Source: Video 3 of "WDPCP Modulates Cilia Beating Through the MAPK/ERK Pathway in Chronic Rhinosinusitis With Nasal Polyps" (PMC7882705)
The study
The authors work with nasal tissue from patients with chronic rhinosinusitis with nasal polyps and from control subjects, and with primary human sinonasal epithelial cells (HSECs) grown at an air-liquid interface. They test what the planar cell polarity protein WDPCP and the MAPK/ERK pathway do in ciliated cells, using WDPCP siRNA and the inhibitor U0126.

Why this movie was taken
It is the control HSEC culture, to be compared with companion movies of siRNA-treated and U0126-treated cultures. Cells came from control subjects and were grown on Transwell inserts; ciliary beating was measured on Day-14 of culture. Whether this control is untreated or given negative-control siRNA is not stated. A single greyscale view, apparently without fluorescent markers. The methods give a high-speed camera at 100 frames per second, 25°C, and 15 s recordings; this file has 256 frames, and its playback timing and scale are not stated.

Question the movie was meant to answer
Is there ciliary movement in the control culture, and if so how fast is it and how is it distributed over the field?

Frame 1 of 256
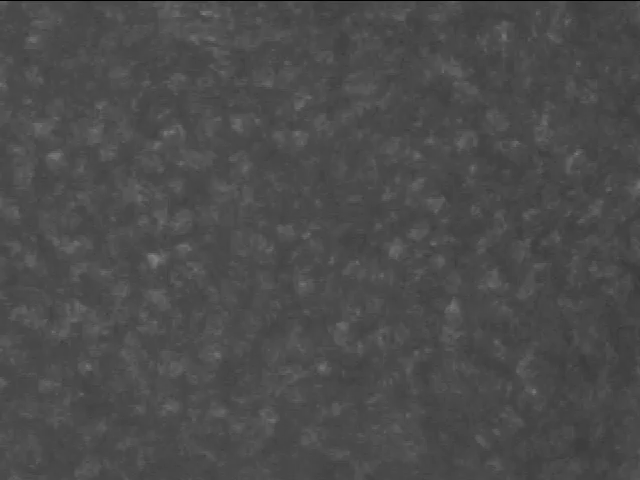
The culture is a sheet of human sinonasal epithelial cells, seen apparently from above, two weeks into differentiation at an air-liquid interface. In such cultures, basal cells give rise to secretory cells and to multiciliated cells, each bearing a few hundred motile cilia anchored by basal bodies at the apical surface. Axonemal dynein, powered by ATP, slides the microtubule doublets to bend each cilium, and beating aligned across cells drives mucus along. Planar cell polarity proteins help set this up: WDPCP is known from other work to support ciliogenesis and to act on septins and actin, which bear on basal body docking and orientation. The companion cultures test whether losing WDPCP or blocking MEK/ERK with U0126 impairs beating; this control supplies the baseline.

The sheet looks continuous, with many small brighter patches scattered among darker areas and no obvious bare region. Without a marker, the patches are probably apical surfaces, ciliary tufts or bits of mucus that scatter or refract light differently, and single cilia are not resolved, partly because of compression. One frame cannot show whether anything beats; beating should appear as rapid, repeated brightness changes at fixed places, whereas drifting mucus would travel.

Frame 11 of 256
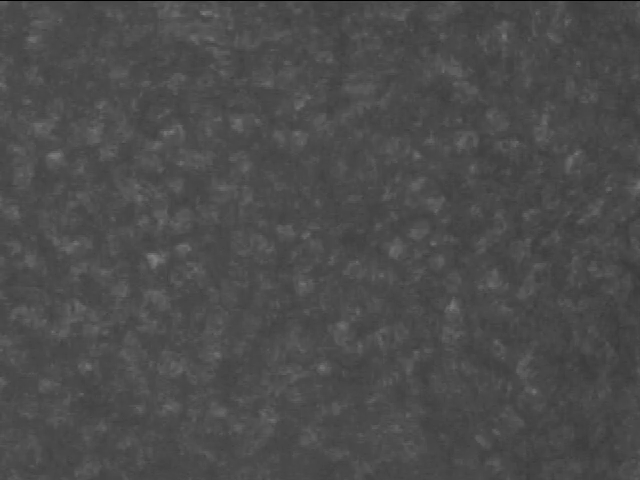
The epithelial sheet holds still over these ten frames, and no ciliary beating can be made out with confidence. The brighter patches keep their places and outlines, so they are probably anchored parts of the cells, such as apical surfaces or ciliary tufts, rather than mucus being carried along; stuck mucus remains possible. Some patches change faintly as the compressed recording fills in its fine texture from a smooth first frame, so these changes cannot be assigned to cilia.

This does not mean the cilia are idle. If the file keeps the 100 frames per second recording rate, the interval is only about 0.1 s. In other human nasal cultures recorded at room temperature, beat frequencies were 2 to 5 Hz (PMC12193728), so a tuft would complete half a cycle or less. Cilia could also bend while their basal bodies stay fixed, leaving the patches where they are.

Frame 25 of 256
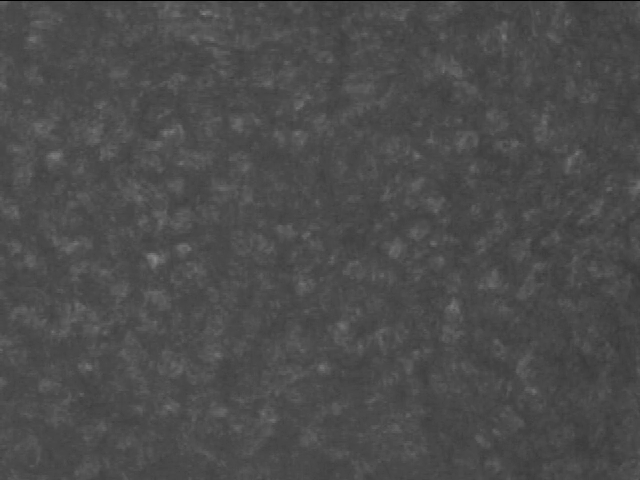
The epithelial sheet again stays in place, and no beat can yet be read with confidence, but one site deserves watching. A broad bright patch, well away from the brightest one, brightens to about frame 15 and then starts to dim without moving. A tuft bending in place could scatter light this way, although the recording is still building up fine texture, so this single rise is not evidence of a stroke. Nothing is carried across the surface, so these frames give no evidence of mucus transport; a thin, clear layer could still flow without carrying anything visible.

At 100 frames per second, about 0.24 s has now passed since the start. That is only half a cycle to about one cycle at 2 to 5 Hz, the range reported for nasal cultures at room temperature in other work, so the absence of a visible repeat says little yet.

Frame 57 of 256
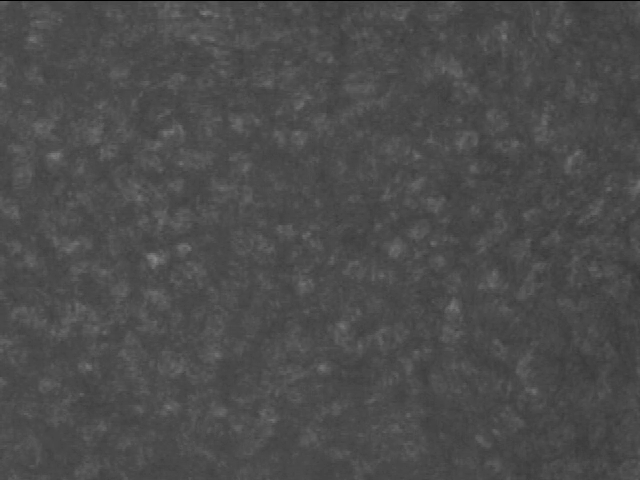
At the broad bright patch, brightness falls to a low near frames 40 to 45 and then recovers, while the patch keeps its place and outline. That is what a tuft would do if its cilia tilted and returned while their basal bodies stayed anchored, though one dip cannot establish a beat. The sheet itself is mechanically quiet, with no sign of cells shifting, rounding up or leaving, and no mucus transport. Much of the remaining fine texture changes in one step across the whole field at frame 31, which is a compression refresh; the dip and recovery at the broad patch continue well after it.

This interval lasts about 0.32 s at the recording rate, time for about one stroke at 2 to 5 Hz. Ciliated cells may still be few or short-ciliated: in other nasal cultures they were first detected at about day 14, and their cilia were longer by day 28 (PMC4063947). Weak, local brightness changes would fit such a young epithelium.

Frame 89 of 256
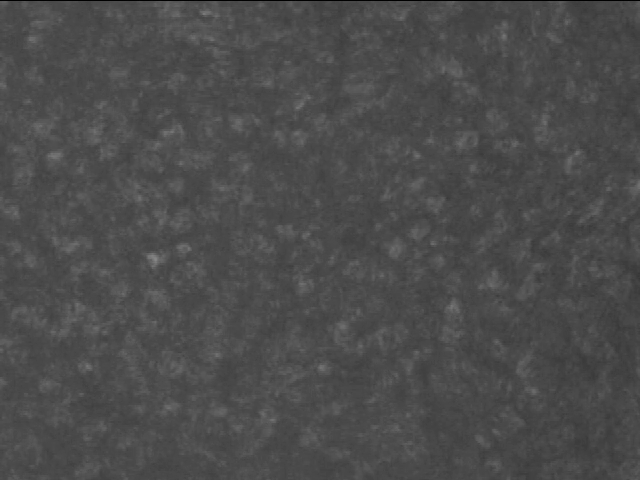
Brightness now rises and falls at several separate places while the epithelial sheet holds still. A small triangular patch brightens to about frame 65 and then dims, whereas the fainter lobe of a two-lobed patch elsewhere dims to about frame 70 and then brightens. Opposite changes at two fixed sites argue against vibration, a lighting change or a field-wide compression refresh, such as the one at frame 61. They would fit tufts bending out of step with one another; local compression is not excluded by one swing each.

The brightest patch and its smaller neighbour keep their outlines and change little, and no mucus is carried. At the recording rate the interval adds about 0.32 s, for roughly 0.9 s since the start, so a site beating at 2 to 3 Hz would have had time for about two strokes.

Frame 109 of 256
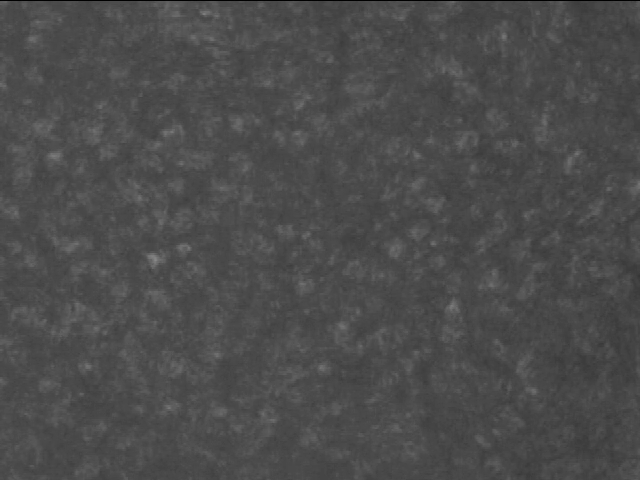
The out-of-step changes reverse, as a cycling structure should. The two-lobed patch, bright near frame 92, is dim by frame 109, while the triangular patch goes from dim to bright over the same time. The broad patch brightens and fades again within the interval. None of them moves, so the cells stay in place and the light they scatter changes, which is more probably tufts bending than mucus passing over. The brightest patch and its smaller neighbour change much less.

At the recording rate the interval is 0.2 s, about half of a stroke at 2 to 3 Hz, and about 1.1 s has passed since the start. In other airway epithelia neighbouring cilia beat slightly out of phase, as metachronal waves. No wave is seen sweeping from patch to patch here, so the cells' phases may simply be unrelated, as might be expected if tufts in a young culture are not yet coordinated.

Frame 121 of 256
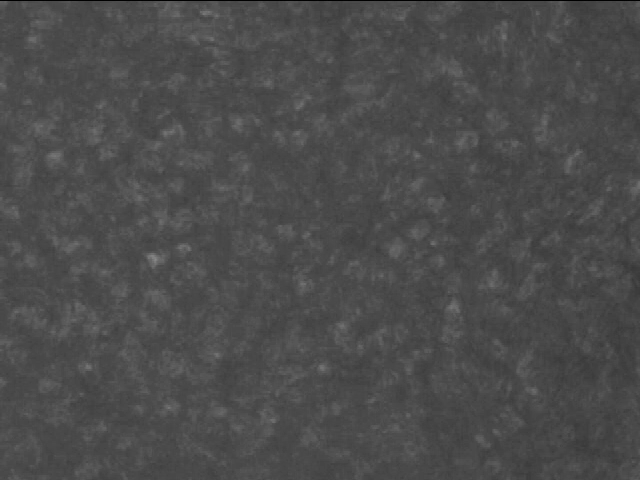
The local brightness changes continue while the epithelial sheet stays in place. The two-lobed patch starts to brighten again from its low and the triangular patch fades from its high, both gradually before frame 121. At frame 121 fine texture shifts in one step across the whole field. Cilia on separate cells would be unlikely to change together in one step, so that shift is more probably a compression refresh than a coordinated stroke; the earlier gradual changes do not share its timing.

That distinction matters for the biology, because compression that holds texture nearly constant could erase small, rapid changes and leave only the larger or slower ones. At the recording rate, 0.12 s covers about a quarter of a stroke at 2 to 3 Hz, so these frames show a phase of a possible cycle, not a whole one. The brightest patch and its smaller neighbour stay fixed, and no mucus is carried.

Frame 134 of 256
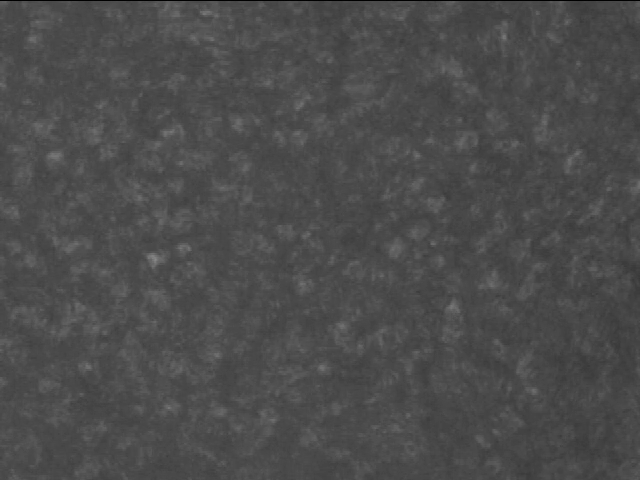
The brightness changes now repeat, which is the first real sign of ciliary beating in this culture. The two-lobed patch reaches a second high near frame 128, about 35 frames after the one near frame 93, while the triangular patch returns to a low about 40 frames after its previous one. Followed at fixed places over the whole sheet, brightness on average tends to recur after about 38 frames. That spacing differs from the 30-frame compression refresh. The patches stay where they are, so anchored tufts bending and recovering are the simplest explanation.

At the recording rate, 35 to 40 frames per cycle means about 2.5 to 3 Hz, within the 2 to 5 Hz reported for nasal cultures at room temperature. The changes are small and single cilia are not resolved, so dynein-driven strokes are inferred rather than seen. The curved patch beside the brightest one barely changes, and no mucus is carried.

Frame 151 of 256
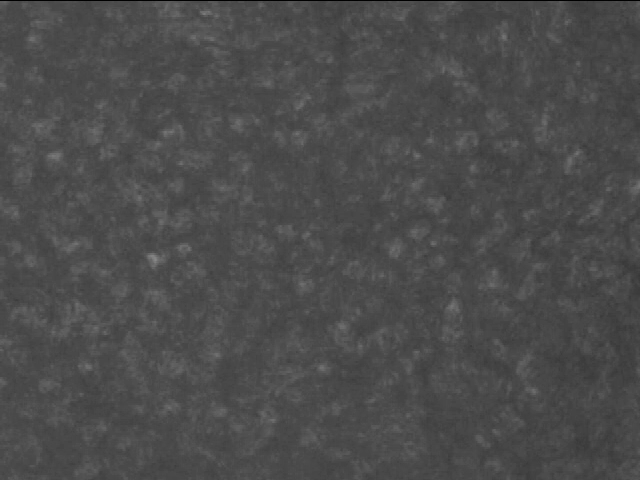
The cycles go on at fixed sites in the epithelium. The triangular patch rises from its low to a new high by frame 151, about 42 frames after the last, while the two-lobed patch falls from high to low. Their opposite timing shows that these sites do not beat together. At the end, fine texture softens in one step across the whole field, which is a compression refresh rather than a coordinated stroke.

This interval adds 0.17 s at the recording rate, less than half of a stroke at 2 to 3 Hz, for roughly 1.5 s in all. In other well-ciliated airway cultures, mucus can travel at tens of micrometres per second, so over that total it could cross a few cell widths. None of the visible patches has done so, which argues against their being freely carried mucus. Beating without transport is plausible where the surface holds little visible mucus, or where cilia lack the shared orientation that planar cell polarity provides.

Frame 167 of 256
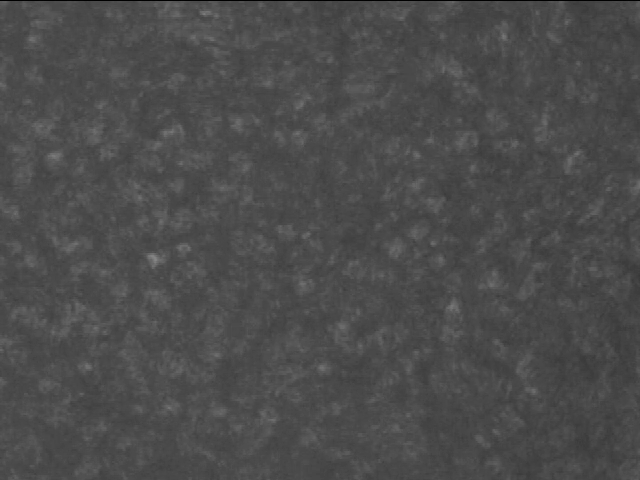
One round patch now shows the cycle plainly enough to see. This small patch, beside the elongated patch with a brighter tip, brightens steadily through the interval, while the triangular patch not far from it dims. Neither moves, so each probably carries its own tuft in its own phase. The elongated patch itself brightens only slightly and its tip does not swing from side to side, so it gives no sign of a tuft making large strokes. The brightest patch stays steady and no mucus is carried.

At the recording rate this interval adds 0.16 s, less than half of a stroke at 2 to 3 Hz, for roughly 1.7 s in all. The outlines persist while brightness changes, which is what would be seen if the focus lies at or below the ciliary bases and moving shafts above alter the light passing to or from them; that is a guess.

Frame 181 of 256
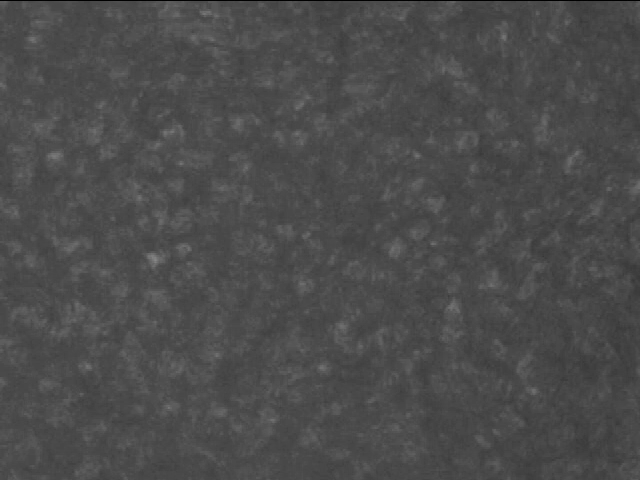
The round patch beside the elongated one stays bright until about frame 175, then dims sharply by frame 181. The dimming begins a few frames before a compression refresh at frame 181, which accounts for the simultaneous texture change in other cells and may exaggerate the final drop. The patch therefore appears to have passed its peak and begun the other half of its cycle. The brightest patch and its smaller neighbour, the paired rounded patches and the elongated patch all stay put, and no mucus is carried.

At the recording rate this interval adds 0.14 s, about a third of a stroke at 2 to 3 Hz, for roughly 1.8 s in all. This site changes more than its neighbours, so visible activity is not equal everywhere. That could reflect tufts at different stages of growth, or only tufts that lie in better focus or scatter more light; brightness alone cannot separate these.

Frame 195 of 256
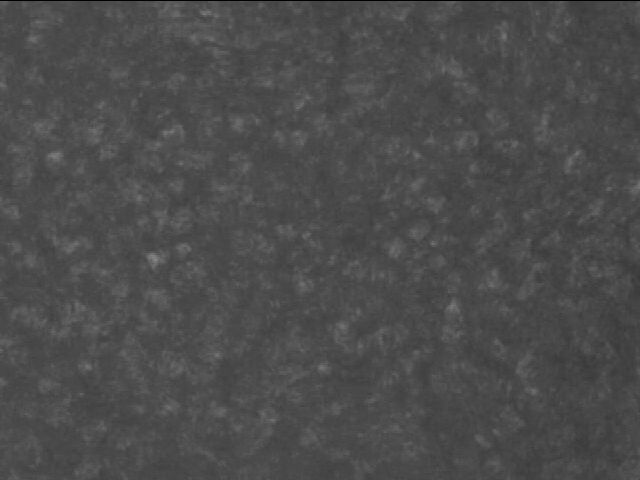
The triangular patch brightens to a fourth high near frame 197, and its highs have come about 43 to 46 frames apart since frame 65. Such regular timing at one anchored site is what dynein-driven beating would give and is hard to explain by passing mucus. The round patch beside the elongated one stays dim for most of the interval, in a different phase, and the broad patch brightens. All keep their outlines, the cells hold their places, and no mucus is carried.

At the recording rate this interval adds 0.14 s, about a third of a stroke, for roughly 1.9 s in all. A spacing of 43 to 46 frames corresponds to about 2.2 to 2.3 Hz, or some four strokes since the start. Large, sweeping strokes are still not seen, so the beat shows itself only as small brightness swings; small amplitude, poor focus and compression could each be responsible.

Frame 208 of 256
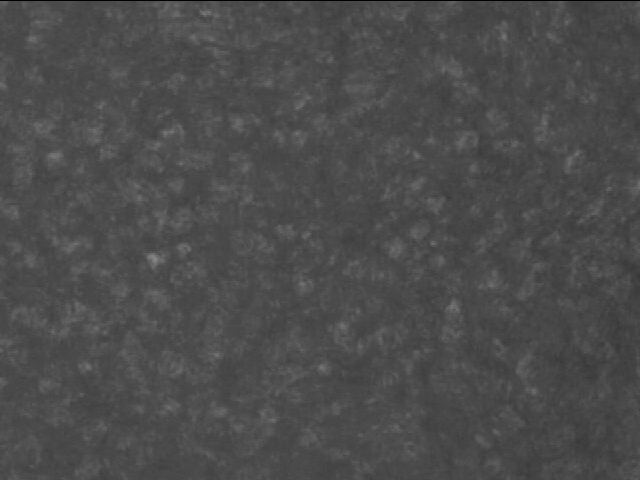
The anchored sites move on to the opposite phase. The triangular patch and the broad patch both dim, while the round patch beside the elongated one brightens again. The brightest patch brightens slightly near frame 206 and the small patches beside it change texture at somewhat different moments. No compression refresh crosses the field in this interval, so these changes are local, but single steps like those at the brightest patch are as likely to be local compression as dynein-driven bending. The cells hold their places and no mucus is carried.

At the recording rate this interval adds 0.13 s, about a third of a stroke at 2 to 3 Hz, for roughly 2.1 s in all. The sites that brighten and those that dim lie close enough to rule out a change of lighting or focus. Each probably follows its own tuft.

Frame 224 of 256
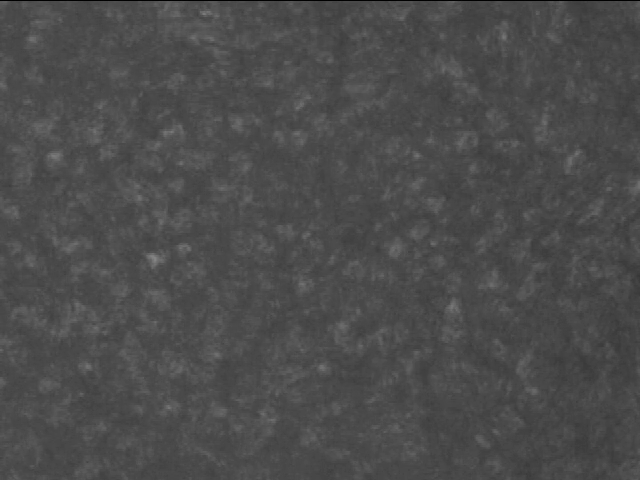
The round patch beside the elongated one reaches another high at about frames 211 to 218 and then dims by frame 224, repeating the rise and fall it showed some 43 frames earlier. The broad patch also brightens and begins to fade. The brightest patch and the elongated patch keep their outlines, no mucus is carried, and a compression refresh at frame 211 accounts for the texture change shared by other cells.

At the recording rate this interval adds 0.16 s, less than half of a stroke, for roughly 2.2 s in all. A cycle near 2.3 Hz is slow beside the 8 to 25 Hz described for airway cilia at 37°C (PMC7312665), but the recording was made at 25°C. Cooling slows dynein's cycle without necessarily stopping it, and other nasal cultures at room temperature beat at 2 to 5 Hz. Temperature may therefore explain much of the slowness, and immature cilia could add to it.

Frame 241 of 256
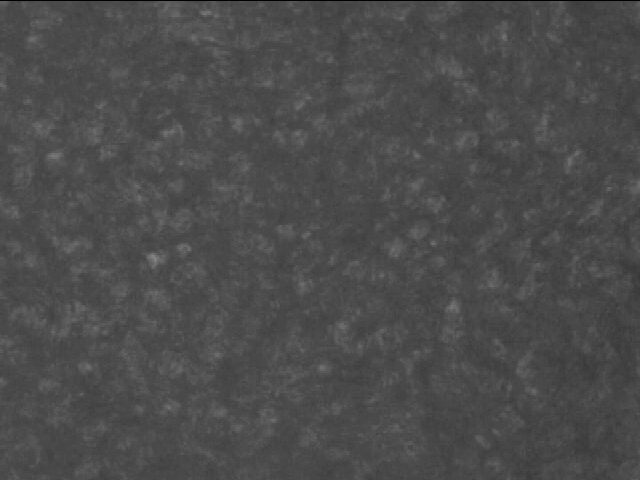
The round patch beside the elongated one passes through a low near frame 235 and begins to recover, while the broad patch brightens and then fades. Both keep their places, so the cycle continues at anchored sites. Elsewhere fine texture is nearly constant until it shifts across many cells at frame 241, again more probably a compression refresh than a shared stroke.

At the recording rate this interval adds 0.17 s, less than half of a stroke, for about 2.4 s in all. The brightest patch offers a contrast. If it were mucus caught on a beating tuft, the cilia would probably make it tremble or rock with each stroke. It does neither, and it shows no steady cycle of its own. It is therefore more likely part of a cell, or mucus resting where cilia are sparse or weakly moving, than a site of beating like the patches that brighten and fade.

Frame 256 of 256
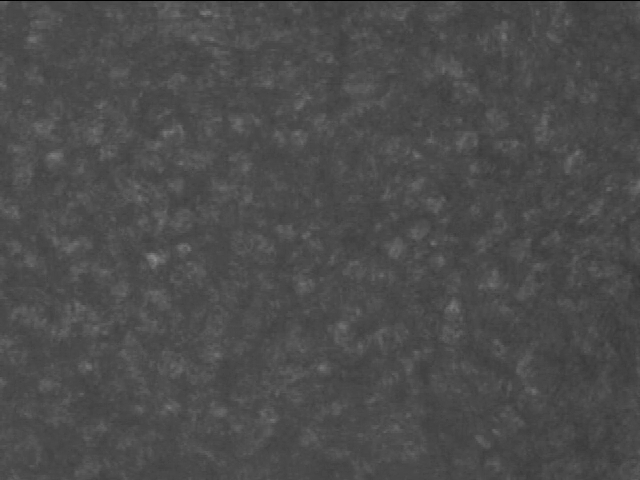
The round patch beside the elongated one brightens again up to the end of the recording, starting another cycle. The sheet's cells hold their places, the brightest patch and its curved neighbour keep their outlines, and no mucus is carried. Over the whole recording, brightness at fixed places rises and falls with a weak rhythm of about 40 frames per cycle, present in almost every part of the field and strongest at a few scattered patches.

At the recording rate the movie lasts about 2.6 s, so this rhythm is near 2.3 Hz, about six strokes. Neighbouring patches are out of step and nothing drifts, so vibration and flow do not explain it; slow ciliary beating is the simplest reading, although no cilium is resolved. Dynein therefore probably drives small, locally independent strokes in this Day-14 control. Because compression hides weak motion, a quiet-looking companion culture could not by eye alone be blamed on WDPCP loss or MEK/ERK inhibition.

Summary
In this human sinonasal epithelium, multiciliated cells anchor motile cilia to their apical surface through basal bodies. Axonemal dynein bends the cilia, and strokes aligned across cells, which planar cell polarity helps set up, carry mucus along. WDPCP is known from other work to support ciliogenesis. At the recording rate, which the file may not keep, the movie covers about 2.6 s. Throughout, the cells hold their places and the patches keep their outlines. Within that still sheet, brightness at fixed sites rises and falls: a broad patch dips and recovers by frame 57, a triangular and a two-lobed patch change in opposite directions (frames 57 to 109), and by frame 134 the changes clearly repeat. A small round patch is bright near frames 167 to 175, dim near 185, bright near 215, dim near 235 and brightening at the end. The usual cycle is about 40 frames, unlike the compression refresh that alters texture across the field every 30 frames. No mucus is carried.

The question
Yes, probably: this control shows weak, slow ciliary movement. Followed at fixed places, brightness has a rhythm near 2.3 Hz if the file plays at 100 frames per second, with most clearly rhythmic sites between 1.8 and 3.0 Hz. That lies within the 2 to 5 Hz reported for other nasal cultures at room temperature (PMC12193728). The rhythm is present across almost the whole field, and clearly rhythmic sites, about 5% of the places followed, are scattered fairly evenly, with a few strong ones. This is not a fraction of ciliated cells, because compression hides weak motion. Single strokes are not resolved, so the link to cilia is an inference; a still or randomly flickering sheet compressed in a similar way did not give this rhythm. The companion siRNA and U0126 recordings, examined in the same way, contain local areas cycling at about 4 to 5.5 Hz, so these three files alone do not show that the control beats faster. Uncompressed recordings from several cultures are needed for that comparison.

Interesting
First, the beat is local. At the strongest sites brightness stays in step only across about one patch, and nearby patches differ in phase, so no wave is seen crossing cells. Tufts may not yet share timing or orientation; I am fairly sure of the independence, but not of its cause. Imaging stroke direction in the uncompressed recording, then staining basal feet, would test it.

Second, beating comes without visible transport. The patches never travel, so they are probably cell-anchored, and there may be little mucus to carry or no shared stroke direction. Beads added to the apical surface would test transport, and MUC5AC staining would identify mucus.

Third, sites differ. The round patch swings by about half its average contrast, whereas the brightest patch is nearly steady and the elongated patch with a brighter tip does not swing. The steady ones may lack mature motile cilia, or lie at a different height; this is a guess. In other nasal cultures cilia were longer at day 28 than at day 14 (PMC4063947), so imaging the same field at ciliary tips from Day-14 to Day-28, then staining acetylated tubulin, would separate these.

